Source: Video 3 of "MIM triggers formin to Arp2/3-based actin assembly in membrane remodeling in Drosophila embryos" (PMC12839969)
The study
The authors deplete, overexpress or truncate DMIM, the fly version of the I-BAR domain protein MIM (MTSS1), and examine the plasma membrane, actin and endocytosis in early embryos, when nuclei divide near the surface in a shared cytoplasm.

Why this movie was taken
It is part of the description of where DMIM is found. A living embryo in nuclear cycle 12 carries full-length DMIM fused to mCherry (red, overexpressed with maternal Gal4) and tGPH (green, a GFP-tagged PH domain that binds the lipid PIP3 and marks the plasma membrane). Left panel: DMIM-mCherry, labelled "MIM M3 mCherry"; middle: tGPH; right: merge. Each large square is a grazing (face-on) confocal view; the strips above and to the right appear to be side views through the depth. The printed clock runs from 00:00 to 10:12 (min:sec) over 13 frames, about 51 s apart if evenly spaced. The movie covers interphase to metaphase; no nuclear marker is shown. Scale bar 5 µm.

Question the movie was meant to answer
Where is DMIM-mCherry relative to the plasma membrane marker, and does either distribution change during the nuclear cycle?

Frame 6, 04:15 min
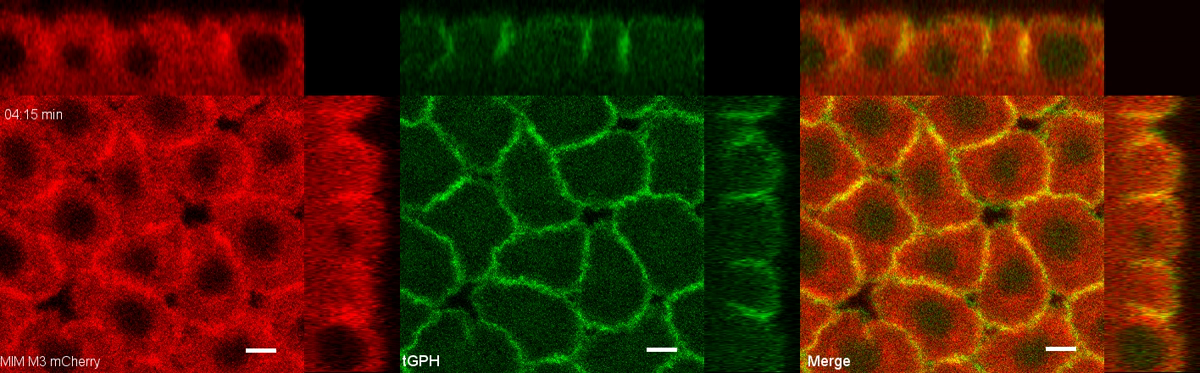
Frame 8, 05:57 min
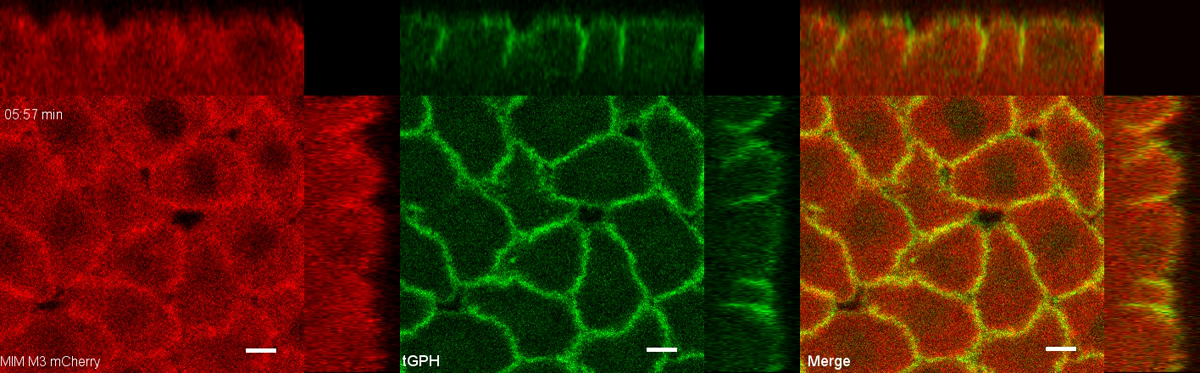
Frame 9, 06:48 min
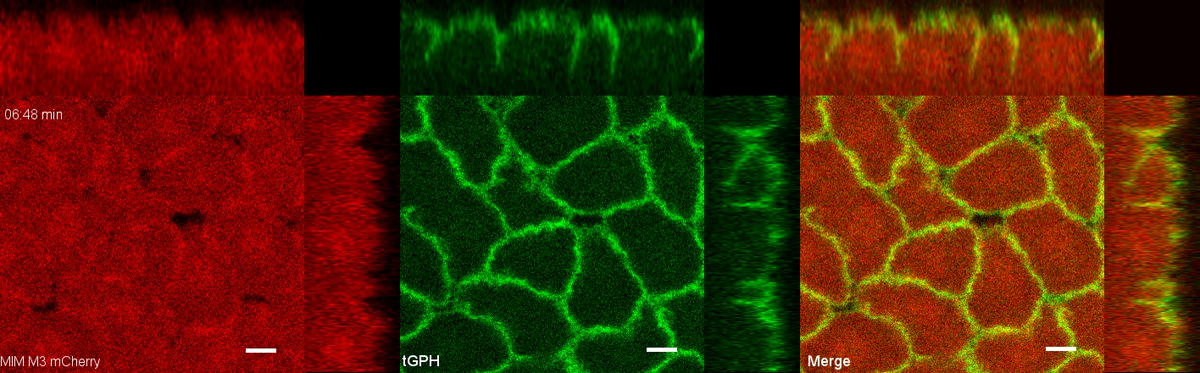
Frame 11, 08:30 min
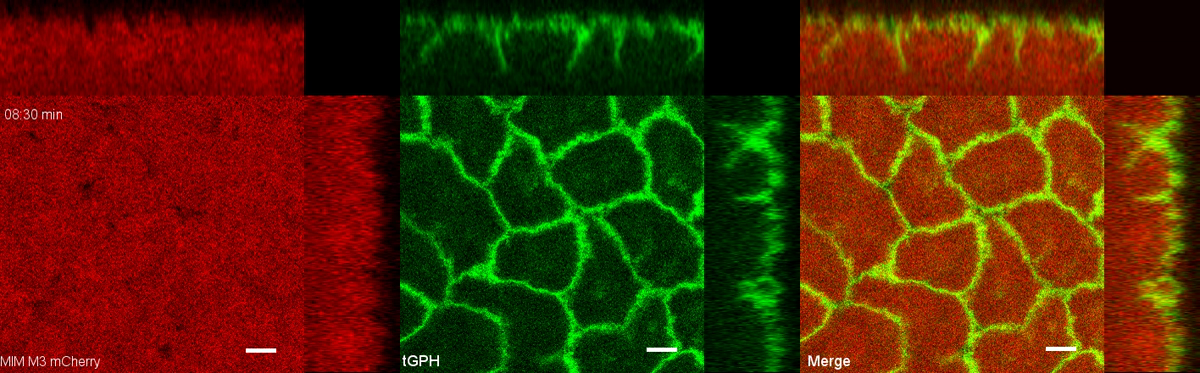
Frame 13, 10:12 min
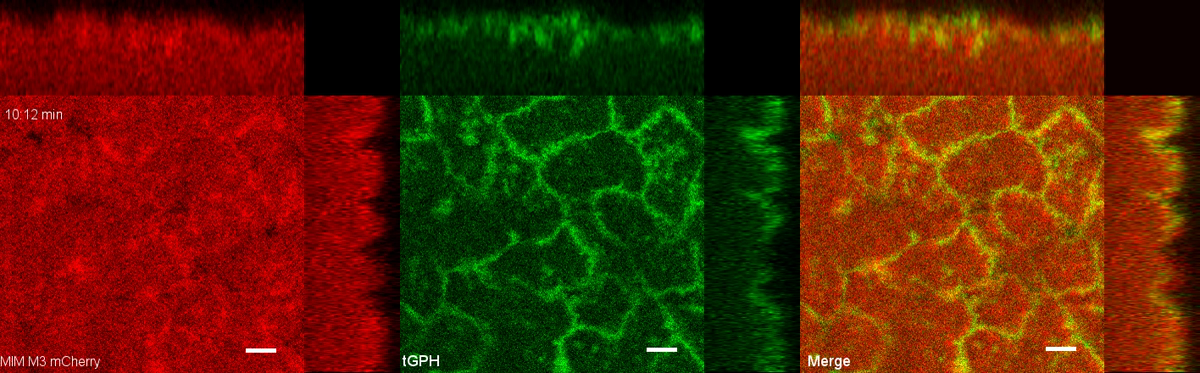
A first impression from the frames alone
TGPH strengthens on the membrane just as DMIM is lost. Frames: between 05:57 and 08:30 tGPH becomes brighter and thicker along borders and forms a stronger surface line in side view, while DMIM contrast drops on the same borders. Established: I-BAR domains bind phosphoinositide-rich membrane and PH domains bind phosphoinositide headgroups. Inference: overexpressed DMIM may mask or cluster the lipids so that its release exposes them to tGPH. Alternatives are a real mitotic rise in PIP3, or more membrane packed into the section by folding and by domains pressing together. The background does not predict this reciprocal change.

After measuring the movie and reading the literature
Membrane marker also brightens without added DMIM
In this one fly embryo a membrane lipid marker brightens as DMIM leaves the membrane in mitosis, which the paper already reports, and it also brightens in one embryo without added DMIM and, less clearly, in one DMIM-depleted embryo, so the idea that DMIM's release exposes the lipid is not supported.

What is seen. In this one embryo, tGPH on cap borders climbs from 91 to 132 grey levels above the cap interior between frames 8 and 11, and the surface layer in side view goes from 27 (frame 7) to 90 (frame 10). The DMIM border/cytoplasm ratio falls from 1.24 to 1.02. Borders brighten without widening over those frames. The surface stays in place, clipping is about 1% and interior signal barely moves, so focus and gain do not explain it. The observation is confirmed, with limits: tGPH rises from frame 2, while DMIM is bound, and falls in frames 12-13 while DMIM is still almost absent.

What is missing. The decisive tests are not in these movies: tGPH in a dmim null, tGPH with retained I-BAR, and a neutral membrane marker beside tGPH. The cause is therefore untested.

Does the rise need DMIM release? Both other tGPH movies show a rise (2 of 2). The control, without added DMIM, is clear: border 87 to 136, surface 54 to 108. It shows that release of overexpressed DMIM is not required. It does not exclude endogenous DMIM, which also becomes cytosolic. The mimi embryo speaks to that, but weakly: borders about 75 to 97 with large swings, surface 33 to 70, hardly above its early value of 67. Folded caps disturb its border mask.

What goes against this reading. The fold rise follows DMIM dose: border 2.0x in the overexpressor, 1.6x in control, about 1.3x in mimi, one embryo each. Masking would predict this. So would the reduced protrusions reported in overexpressors, clipping in the control, or unknown display scaling.

Likely cause (inferred). Endocytosis falls at metaphase and membrane components stay on the furrow. More membrane in the section, more PIP3 or more Arf-GTP, to which this PH domain also responds, may each contribute. I-BAR-GFP, which stays bound, also brightens on borders (1 of 1), as more available membrane or lipid would give. DE-Cad-GFP does not rise in mid-cycle (1 of 1), which argues against packing alone, although it is not a neutral marker.

The paper. It states that DMIM-mCherry falls at metaphase while tGPH increases on the membrane, plots this in Fig. 3J and shows it in Fig. S1I. The observation is already published. Masking was not found in the passages read or in the searches, and these movies give it no more than weak, confounded support.

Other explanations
1. DMIM masks or clusters lipid and its release frees it for tGPH (about 8% as main cause; a minor part cannot be excluded). For: the steepest rise coincides with DMIM loss (1 of 1 embryo); the fold rise is largest in the overexpressor (border 2.0x, against 1.6x control and about 1.3x mimi; surface from its low point 3.3x, 2.0x, 2.1x), one embryo each. Against: the rise occurs without added DMIM and, weakly, with DMIM depleted; it begins while DMIM is bound and reverses before DMIM returns; MIM is described as binding PIP2 and this PH domain prefers PIP3. 2. More membrane in the section through closing gaps and close apposition (contributes, about 50%). For: gaps close in frames 8-11; retained I-BAR-GFP borders rise about 60 to 98 in 1 of 1 embryo. Against: the surface rises most, border width is flat, DE-Cad-GFP does not rise in mid-cycle (72 to 45-68) though it ends at 94 (1 of 1 control); DE-Cad is not neutral. 3. True PIP3 or Arf-GTP rise, or lipid retention through reduced endocytosis (contributes, about 60%; not exclusive with 2). For: checks. Against: not measured in any movie. 4. Fewer interphase protrusions in the overexpressor give a low start and hence a larger fold (plausible, about 40%); Fig. 2 text reports decreased protrusions. 5. Focus, gain or display artefact (about 3% as main cause for frames 8-11).

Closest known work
Nearest: PMC12839969 (the source; passages and Figs. 2, 3, S1 opened): same reciprocal change, stated and plotted; no masking account in the passages read. PMC4359736 (passages opened): dynamin and clathrin leave the furrow membrane at metaphase, endocytosis falls and membrane proteins stay; it suggests a change in membrane lipid composition at mitosis; no PIP3 probe followed. PMC4640550 (passages opened): the Steppke PH domain, used in tGPH, prefers PIP3, but its Arf-GTP contacts matter more for GFP-Steppke at furrows. PMC13390627 (passages opened): GFP:Grp1[PH] membrane/cytoplasm ratio followed in pole buds to cycle 10 metaphase; different cells, no DMIM. Search result only, not opened: PMC5533756 (I-BAR lipid binding). What is left as new: only the untested masking idea and the dose-ordered fold rise, one embryo per condition.

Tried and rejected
Mean border intensity in the control was replaced by medians because of clipping. Border thickening within frames 8-11 was not found. Comparing absolute rises between movies was dropped, as display scaling is unknown; fold rises are affected too. Phases were aligned by shape and timing, as Videos 1 and 2 have no nuclear marker. The mimi border mask picks up cap folds; a segmentation-free total for mimi was not completed (the printed output of a check was cut off). My first version cited a malformed paper id, now removed, and gave the control as excluding masking, which it cannot do alone because endogenous DMIM is present.

